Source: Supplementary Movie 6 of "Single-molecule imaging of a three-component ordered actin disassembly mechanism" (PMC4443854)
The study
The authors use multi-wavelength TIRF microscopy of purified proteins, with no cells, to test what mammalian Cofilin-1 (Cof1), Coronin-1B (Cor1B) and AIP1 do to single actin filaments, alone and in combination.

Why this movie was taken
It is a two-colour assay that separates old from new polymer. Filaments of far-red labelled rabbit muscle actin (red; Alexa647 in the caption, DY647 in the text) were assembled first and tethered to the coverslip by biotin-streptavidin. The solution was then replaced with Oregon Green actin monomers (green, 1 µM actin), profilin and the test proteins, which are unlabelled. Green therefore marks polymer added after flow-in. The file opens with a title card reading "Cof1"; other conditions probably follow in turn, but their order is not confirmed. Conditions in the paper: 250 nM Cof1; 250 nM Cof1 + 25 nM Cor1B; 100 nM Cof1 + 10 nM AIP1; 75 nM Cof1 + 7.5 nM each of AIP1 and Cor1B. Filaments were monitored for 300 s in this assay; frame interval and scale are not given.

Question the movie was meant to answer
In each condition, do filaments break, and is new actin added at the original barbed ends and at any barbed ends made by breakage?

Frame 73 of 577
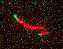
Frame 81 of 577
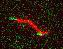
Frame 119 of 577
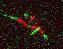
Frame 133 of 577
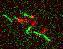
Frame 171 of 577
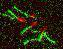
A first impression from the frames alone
A pale or Oregon Green-tinted spot sits at the future break site before the filament visibly parts. Seen: in three runs a pale spot lies on old far-red polymer where a gap opens later. It is at the kink at frame 66 (gap by 73), at the bend at 231 (parted by 247), and in the middle of the long filament at 478, close to where it has parted by 503. Inference: the cut may already exist, with pieces held together by tethers or overlap while a few new subunits add at the hidden barbed end. A bolder option is local exchange or repair of a strained, Cofilin-twisted lattice before full severing. If either holds, visible gaps date severing too late, and in the three-protein case a brief addition could precede the block. Against it: the spots are a few noisy pixels, and neighbouring strands or colour compression can make pale patches.

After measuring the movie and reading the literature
Actin breaks, then regrows while pieces touch
In one of the three proposed places the coloured spot is real and is most likely ordinary regrowth on an end that had already broken while the two pieces still touched; in the second there is no green, and in the third only a weak, passing tint of unproved cause.

The question is whether new actin enters an old filament before it breaks, through a hidden cut or as repair. Two limits come first. The raw separate channels are not available, and the exact order of cut and first green in the best case is not resolved to better than about six frames. Three sites were proposed, and they are three different things.

In the Cof1 run the green spot is real. It rises while intact old filament stays flat. The filament's far end changes shape at frame 50 and the red polymer is in two pieces at 54. The pieces then touch again and look like one kinked filament, which is the state the first reader saw at 66. They part again at 69 and 76-78, with the green on the short distal piece, which lengthens. The fitted green onset is frame 48, range 44-53, slightly before the first clear gap. So growth on a cut end is the best reading, but timing alone does not prove that the cut came first. Tethering and methylcellulose may hold the pieces in contact; that is untested.

In the Cof1+Cor1B run there is no green at the bend before it parts: 5.6-8.4 against 5.7-7.9 at intact sites, while the same profile shows the growing end at about 40.

In the all-three run a tint exceeds every control window at frames 473-484, returns to control level by 485-490, and the filament parts only at 501. Incorporated actin should stay. The tint lies beside a compression-block line, but no codec reset explains its end, so its cause is not shown. Published panels of the same filament show no evident spot, though they are widely spaced.

Over 7 breaks, 4 show no green excess before parting. One, the Cof1 kink, shows growth from a site that had already parted. Two are against or unclear: the all-three tint, and the Cof1+AIP1 crossing, where green rises a little (15.7 to 21.1) as the arm begins to retract and another filament lies in the way. The second and third Cof1 breaks gain green after parting, with a partly misplaced ROI at the second.

What survives of the interpretation is narrow: one Cof1 filament, already parted, looked whole again, so a lasting gap dated its break about 20 frames late. The paper reports growth on severed ends, and its Fig. 5b Cof1 example shows green after the red gap. Movies 2 and 8 have one actin colour and cannot test this. I put true incorporation before severing in the all-three run at about 4%.

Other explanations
1. Subunit exchange or lattice repair before severing (about 4%). For: all-three tint above all controls. Against: it vanishes before the break, and there is no excess at the Cof1+Cor1B bend or Cof1+AIP1 left arm.
2. Brief growth at a hidden all-three cut before capping (about 6%). For: same tint. Against: added polymer should persist, but the tint is gone by 485-490; red stays joined until 500.
3. In Cof1, green enters a few frames before a full cut (about 5%). For: fitted onset 48, small rise at 49-54. Against: shape change at 50, and all lasting green behaves as an end. Not excluded by timing.
4. A separate green filament at the Cof1 kink (about 5%). Against: green stays with the distal red piece.
5. Compression or noise for all three: favoured for two, rejected for the Cof1 kink (steady rise to 48.6).
6. Crossing strand: at the Cof1+AIP1 crossing another filament lies there, so its early green rise cannot be assigned.

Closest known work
Nearest: PMC4443854 (opened; the source), Fig. 5: growth at barbed ends made by severing. Same: new polymer on severed ends, green after red gap. Left over: only that cut pieces can re-touch and look whole, seen clearly for one Cof1 filament; not claimed as new.
PMC5505869 (opened, passages): single-filament ADF severing and depolymerization under flow, anchored at one end; no old/new colour test at break sites in the passages read.
PMC9252579 (abstract only): model of severing and annealing in dendritic networks.
PMC7961102 (abstract only): structural defects at cofilin boundaries.
PMC4337605 (abstract only): AFM of cofilin clusters.
Four searches returned no report of subunit insertion before severing; a limited search.

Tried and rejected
- Single-frame pale pixels: noise over subsampled colour; replaced by G-B and multi-frame means.
- Raw green alone leaks from red; residuals on red also used.
- Codec reset as the end of the all-three tint: not found at 485-489 (flagged jumps 502, 534-538). This went against my reading.
- Survey of bright-red pixels: the tint was the local maximum in 473-484 (28.9, 34.1; 95th percentile about 26); other windows reach 35.5 and 40.4, mostly near green ends.
- Corrected from my first draft: the third-break value 4.8 is from 104-107, not before the gap; the second-break new-end ROI missed the moving end; the Cof1+AIP1 crossing is no longer counted as break-first; the all-three short filament is no longer counted, because red in its ROI changes as it moves (34 to 86).
- Missing tests: raw channels, pulse of labelled monomer, matched-site blind survey over many filaments. The first two cannot be run here; the last needs more filaments than this crop holds.

